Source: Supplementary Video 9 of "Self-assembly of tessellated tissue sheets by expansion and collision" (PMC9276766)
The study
The authors pattern millimetre-scale epithelial monolayers with silicone stencils on collagen IV-coated dishes, remove the stencils and film the tissues for 2-3 days. They also use a simulation of tissue shape to design many-tissue arrays.

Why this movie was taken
It tests one designed array against the simulation. All tissues are wild-type MDCK-2 dog kidney cells, untreated; green and magenta are membrane dyes (CellBrite) that only mark which tissue a cell came from. The dye is diluted as cells divide and spread, so brightness does not directly measure cell number. Single panel: eight circular monolayers, a row of three green, two magenta, then three green. Fixed white lines, labelled "Goal", are the model's predicted steady-state tissue boundaries, not a stain or physical barrier. 4x objective, one frame every 20 min; the printed clock runs from 0 to 2380 min. Imaging began about 30 min after stencil removal. Scale bar 1000 µm. It is not stated whether the displayed fluorescence was segmented.

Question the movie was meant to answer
How do the shapes and boundaries of the tissues change over time, and how do they compare with the white lines?

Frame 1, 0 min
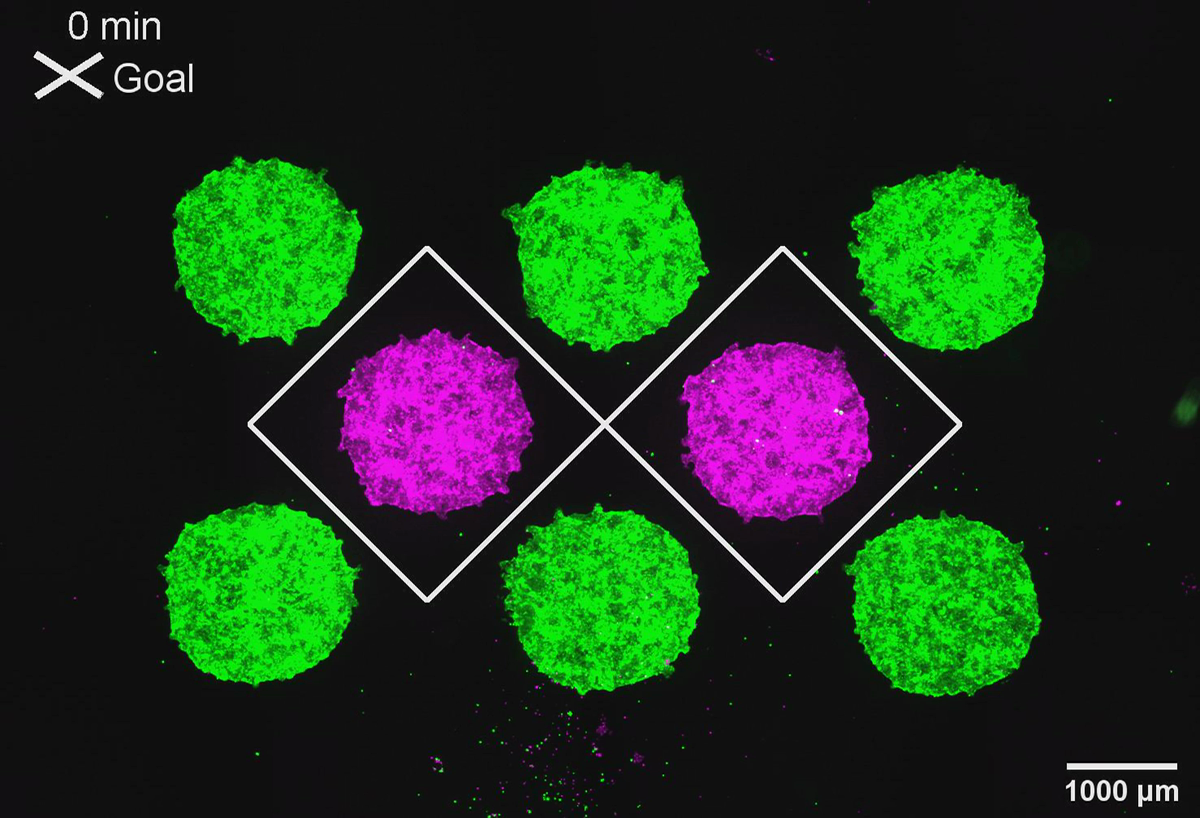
Eight separate sheets of MDCK-2 kidney epithelium, each about 1.7 mm across, sit on collagen IV: two in a middle row, each nested among four neighbours from the outer rows. All are the same cell type, and the two membrane dyes record only tissue of origin; their mottling probably reflects uneven uptake from cell to cell. Within each sheet, cadherin junctions couple neighbouring cells. In such monolayers, removing a confining wall normally lets edge cells extend lamellipodia and crawl onto bare matrix, with followers moving behind them and division supplying more cells. When two sheets collide, contact generally blocks further advance, so a boundary can form where they meet.

The experiment asks whether starting geometry alone can set final shape. The model predicts that each middle tissue, hemmed in by four equal neighbours, will become a diamond, with the two diamonds touching at one corner.

At present the sheets are still near the stencil's circles, and no two touch. Short outgrowths roughly 100 µm long stud every rim, consistent with edge cells starting to advance after some 30 min of freedom, though stencil removal may have roughened the margins. Diagonal neighbours are only about 0.3–0.5 mm apart, against about 1.2–1.4 mm within a row, so diagonal pairs should collide first. Placement is not perfect: the halfway point between facing rims lies up to about 0.13 mm inside the predicted edge, most on the right middle sheet's upper-right flank.

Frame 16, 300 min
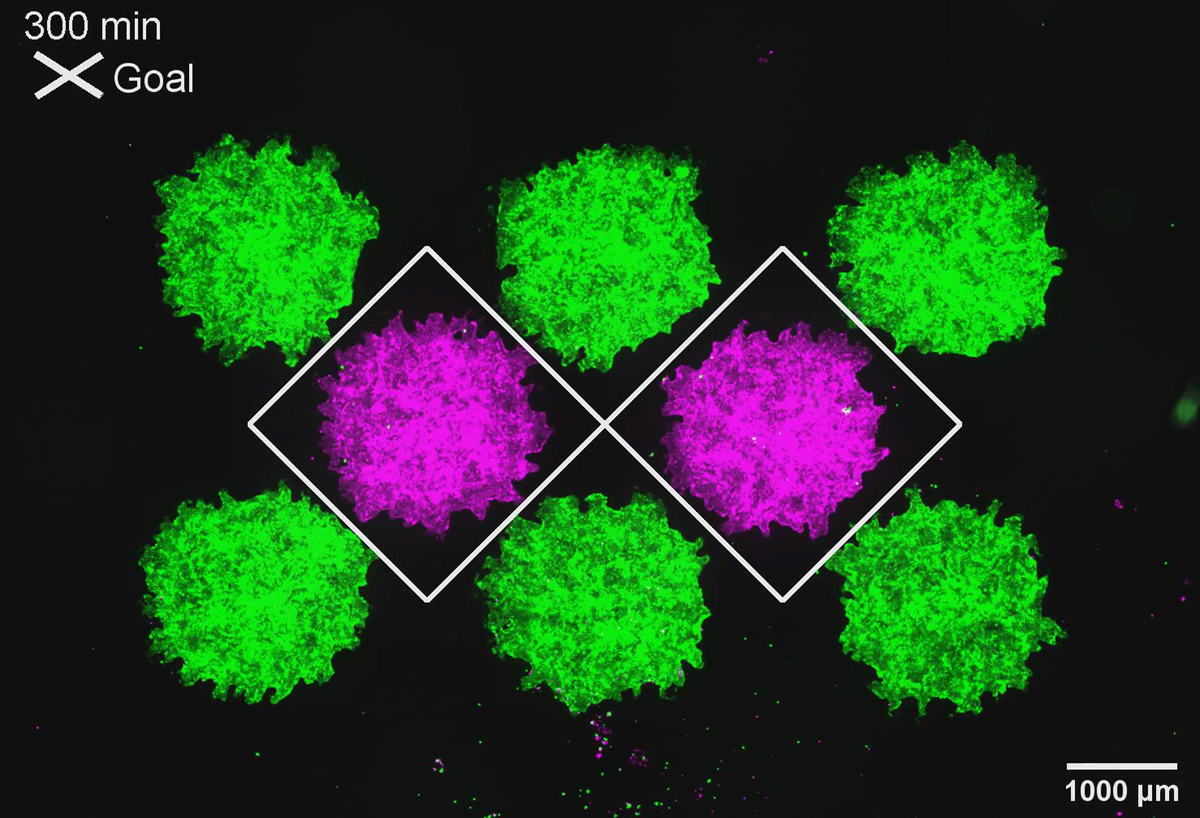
All eight sheets are now migrating outward, each still moving much as if it were alone. The middle tissues' fingertips have widened them from about 1.75 to 2.1 mm, an edge speed of roughly 30–35 µm/h. On average the outer tissues advance as far on their open sides as toward neighbours, although single fronts range from under 10 to about 40 µm/h. That gives no sign of systematic long-range attraction or repulsion and fits a shape rule that acts only on contact.

The short outgrowths have become regularly spaced fingers around most of each rim, probably led by highly protrusive edge cells that pull junction-coupled followers. The membrane dye has dimmed in an outer band while the core stays bright, consistent with rim cells flattening as they spread. Area has grown about 1.35-fold in five hours, more than the roughly 1.25-fold that division alone would give at a 16 h doubling time, the value used to model such MDCK sheets (PMC7498264).

The diagonal gaps are closing unevenly. Leading fingertips nearly touch on the left sheet's two flanks facing the centre sheets and on the right sheet's upper-right flank, whereas the right sheet's upper-left flank still faces about 0.3 mm of bare matrix. The middle tissues remain round, so contact has not yet reshaped them.

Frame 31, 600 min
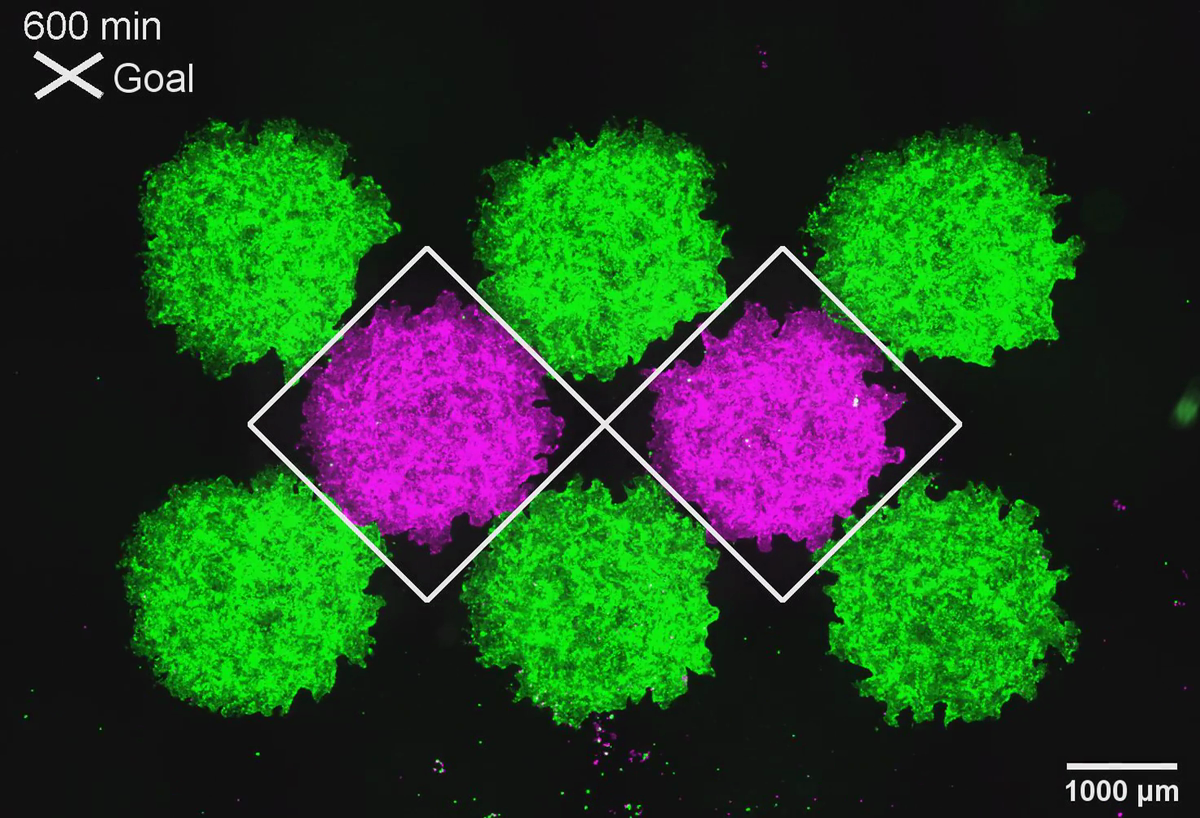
Collision is now starting to shape the tissues. First fingertip contacts form within the first two hours or so of this interval, and by 600 min the middle sheets have met diagonal neighbours along parts of seven of their eight flanks. The left sheet's lower-left flank shows the result clearly: its rim has lost its open fingers and begun to flatten. There the leading cells have run out of bare matrix, and contact inhibition of locomotion probably damps their lamellipodia; pushing between the sheets could also contribute.

The right sheet's upper-left flank is the exception, because bare matrix still separates it from the upper centre sheet along nearly its whole length. That gap was among the wider ones at the start, and the upper centre sheet advanced into it unusually slowly, so initial spacing and local speed together set when each front closes.

Toward the four corners of each diamond, cells still face free matrix and keep fingering outward. The left sheet has widened from about 2.1 to 2.4 mm, roughly 28 µm/h per edge. The outer sheets' open sides advance similarly, so blocked flanks do not yet visibly speed up the free ones. The middle sheets are rounded squares at most, with empty corners and the two not touching.

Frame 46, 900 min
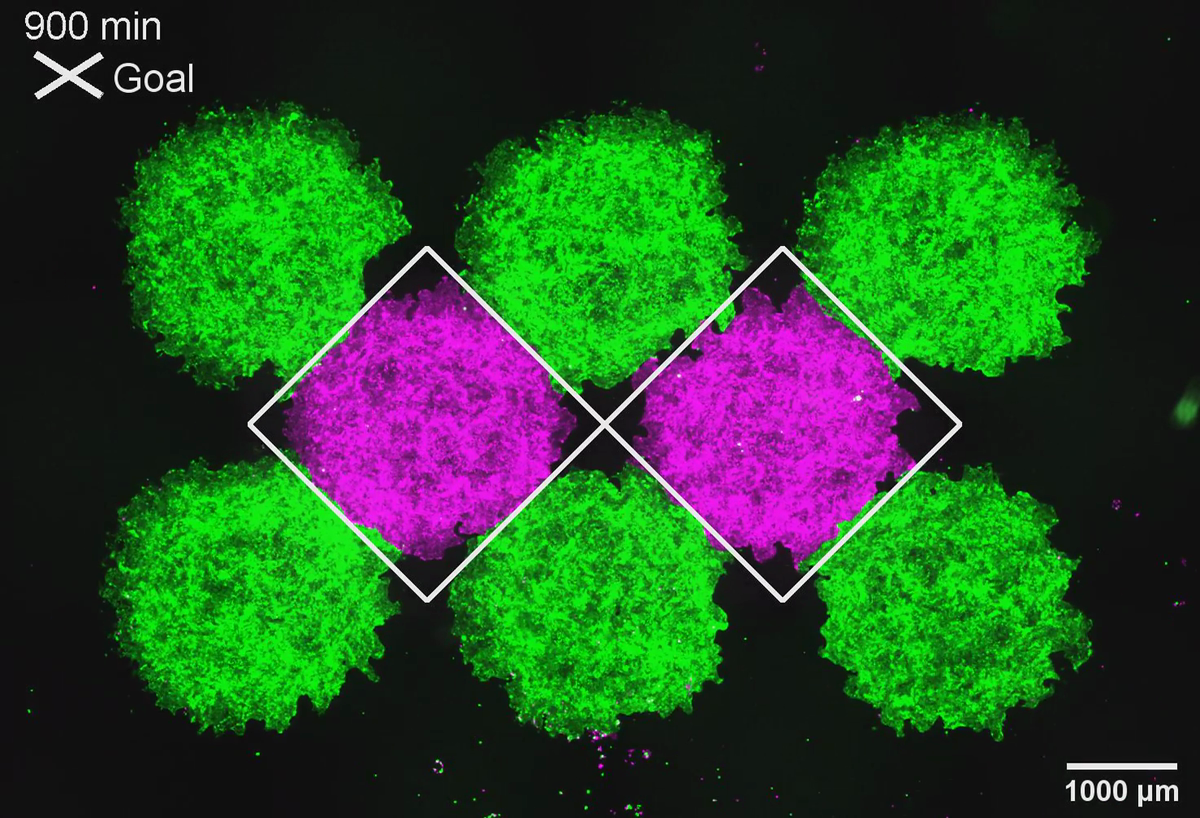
The middle sheets are changing from discs into rounded diamonds, because contact now holds their flanks while their corners stay free. Along most of the predicted edges, rims facing a neighbour have become long, nearly straight seams that stay close to the lines, while corner cells still finger onto bare collagen IV. The left sheet has widened from about 2.4 to 2.65 mm, roughly 27 µm/h per edge, and the gap between the middle sheets has shrunk from about 0.75 to 0.5 mm.

The outer sheets' free rims still advance at about 20–34 µm/h, so arrest remains local to contact. Probably cells at each seam meet similar crowding and motility on both sides, leaving neither sheet an advantage; I see no broad intermixing at this magnification.

The largest offset is on the right sheet, where outer tissue lies up to about 0.15 mm inside both right-hand lines. These seams formed close to where the starting gaps had their midpoints, and flanks that began off-line are generally the ones that settled off-line, so small placement errors probably became seam offsets. Uneven finger arrival could add local lobes, such as the outer-tissue intrusion at the left sheet's lower-left flank and the ragged gap along the right sheet's upper-left flank.

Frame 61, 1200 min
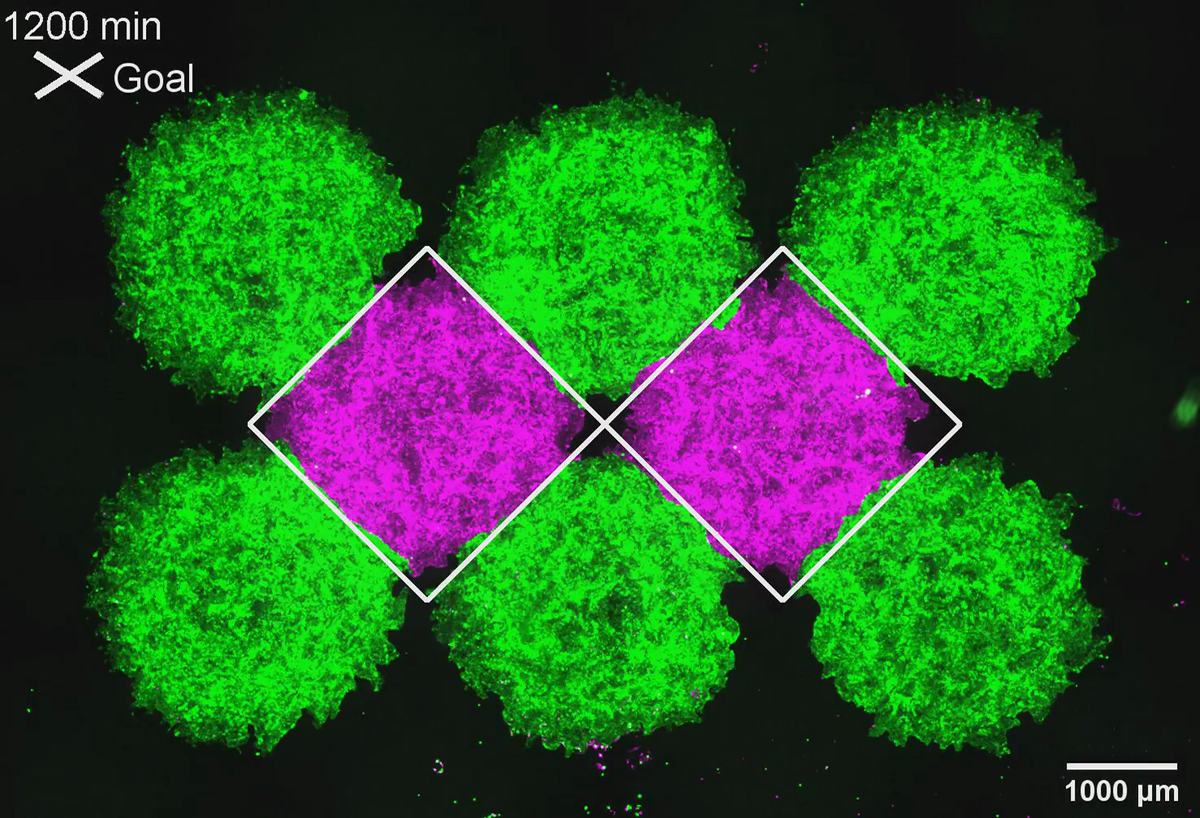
The seams are now zipping outward toward the diamonds' corners. With their flanks blocked, the middle sheets can advance only where cells still face bare matrix. The left sheet has widened from about 2.65 to 2.9 mm, roughly 25 µm/h per edge, close to the outer sheets' free rims, so confinement still does not visibly speed its corners. Dimmer dye there fits flattened, spreading cells.

The notch on the left sheet's lower-right flank and the ragged gaps along the right sheet's upper-left and lower-right flanks have largely closed. Outer-tissue lobes across the lines persist without much spreading, so the seams seem pinned near where they first met, consistent with balanced pressure and motility on both sides. In collisions between MDCK sheets matched in shape and density, the boundary likewise stays put (PMC10354467).

Inside the sheets the cells are still moving. The mottled dye drifts at about 14–18 µm/h, and three outer sheets, the upper-left, upper-right and lower-left, turn slowly counterclockwise as whole tissues. Freely expanding MDCK circles of this starting size are known to develop such tissue-spanning vortices (PMC7498264), so crowding has not yet stopped internal flow.

The middle sheets remain about 0.3 mm apart, and the right sheet's outer corner lags most. Meanwhile, the left and centre sheets of the upper row have closed to about 0.2 mm. If they meet, they will probably cap the corner pocket between them.

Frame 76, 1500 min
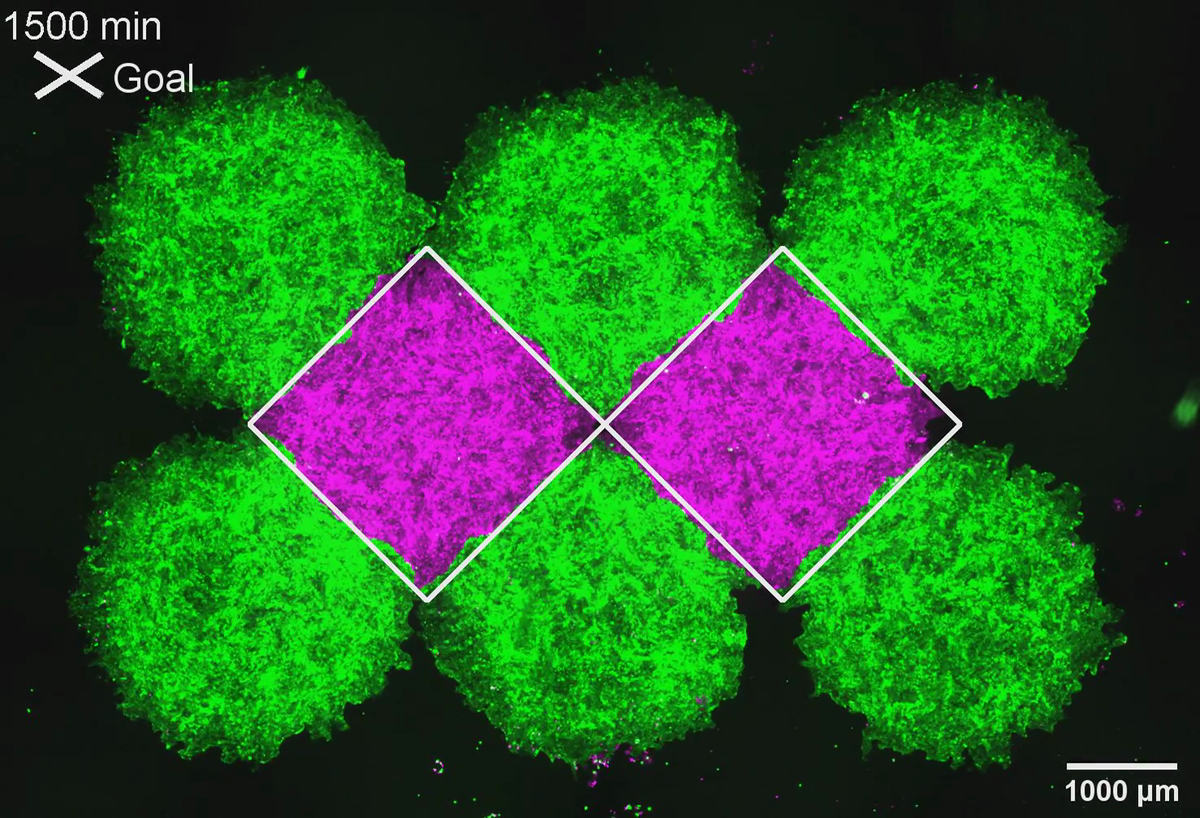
The middle tissues are filling the last bare pockets at their corners, so both are now close to the predicted diamonds. The left sheet has widened from about 2.9 to 3.1 mm and reached its outer corner first, followed by its top. The middle sheets have now converged on the shared vertex, although the lines hide whether they touch. The dark patch beside it is no longer bare: it carries weak dye, so thin or strongly diluted cells have spread into it, leaving at most a tiny gap at the vertex itself.

The left and centre sheets of the upper row met at about 1400 min, capping that corner as expected and probably leaving cells below little bare matrix; their counterparts in the lower row are just meeting. The right sheet's outer corner is still incomplete, where its neighbours remain about 0.4 mm apart.

The seams are not strictly pinned. Averaged along each flank they have crept outward by about 10–35 µm in five hours, partly by filling residual notches, and a small middle-tissue lobe has crossed the left diamond's upper-right line. Free outer rims still advance at roughly 23–31 µm/h, so the slowing belongs to contact rather than exhausted motility. Internal flow also continues: the left middle sheet turns clockwise during this interval while three outer sheets still turn counterclockwise.

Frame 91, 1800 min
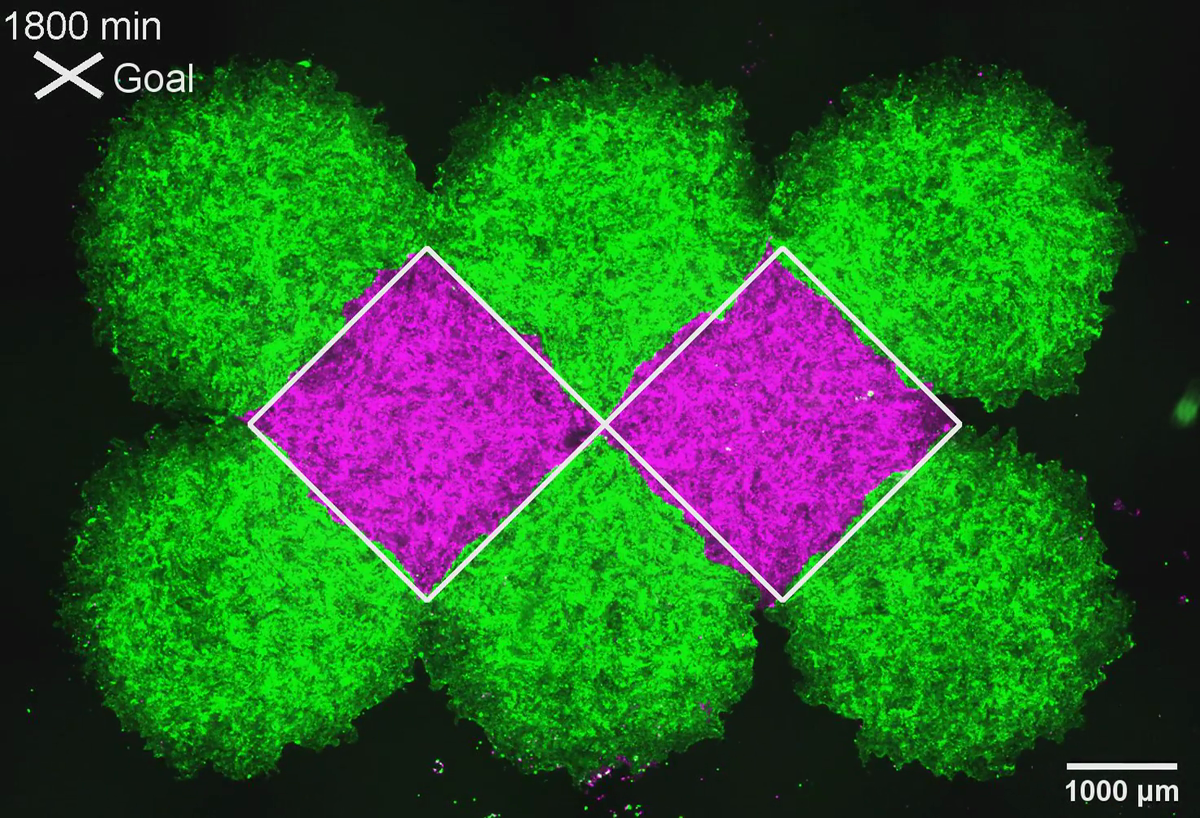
The middle tissues have now essentially become the predicted diamonds, and with their bare matrix nearly used up, their cells are slowing down. Drift of the mottled dye inside both middle sheets has roughly halved, from about 13.5 to 7 µm/h, while within 350 µm of the outer sheets' free rims it stays near 19 µm/h. Enclosure therefore seems to quiet the interior as well as the edge, as expected if crowding damps motility.

Cells have nearly filled the right sheet's lagging outer corner. Small tips extend past the lines at its top and bottom and, by about 80 µm, at the left sheet's outer corner, where the neighbouring outer sheets have already met ahead of the tip.

The seams bias slightly outward on seven of the eight flanks, by about 10–40 µm on average. Middle-tissue lobes have widened beyond the upper-left and lower-left flanks of the right diamond and the upper-left flank of the left one, and middle cells now bulge across the left sheet's lower-left line where outer tissue had intruded. The middle sheets, enclosed while probably still proliferating, may be building crowding pressure that the outer sheets relieve at their free rims, still advancing at roughly 20–33 µm/h. In other MDCK collisions the denser or wider sheet pushes the boundary (PMC10354467), but dye cannot show density here.

The patch beside the shared vertex remains dim but carries dye, so thin or diluted cells occupy it. Middle tissue now fills the space just below the vertex from both sides, so the two sheets probably touch there.

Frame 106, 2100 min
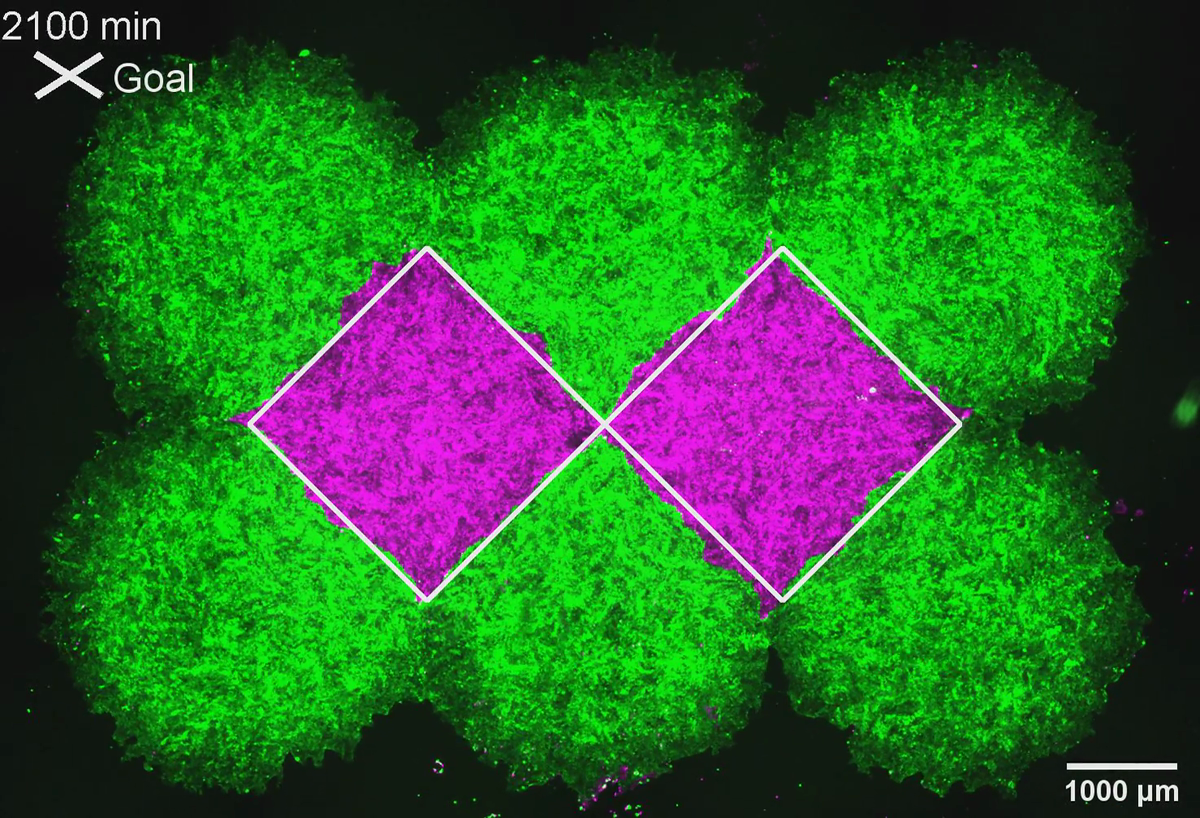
The middle tissues now move very little, but what movement remains is still outward, along some seams as well as at the corners. The left diamond's upper-left and lower-left seams have crept out by about 20–30 µm on average, and its upper-left lobe has grown from about 0.14 to 0.2 mm deep, while the right diamond's seams moved 5–15 µm. This is only a few µm/h, but its bias is consistent, so a small pressure imbalance favouring the enclosed sheets remains possible.

Inside the diamonds, dye drift has fallen further to about 5 µm/h, against about 19 µm/h near the outer sheets' free rims. Outer tissue lying along the seams has slowed as well, to about 6–7 µm/h, so quiescence is spreading outward from the enclosed region, probably through crowding and contact inhibition of locomotion.

The middle sheets also draw into pointed tips beyond the lines, about 0.15 mm long at the left diamond's outer corner and the right diamond's bottom, with smaller ones at its top and outer corner. The left tip keeps lengthening although the outer sheets met ahead of it hours ago, so it is not simply filling bare matrix; the outward-moving outer cells may drag it or squeeze it. The right-hand outer sheets now meet just past the right diamond, sealing that pocket.

The outer sheets still spread at roughly 15–27 µm/h, and their mutual seams lengthen outward. The array as a whole is still growing, while the enclosed diamonds hold close to the predicted shape.

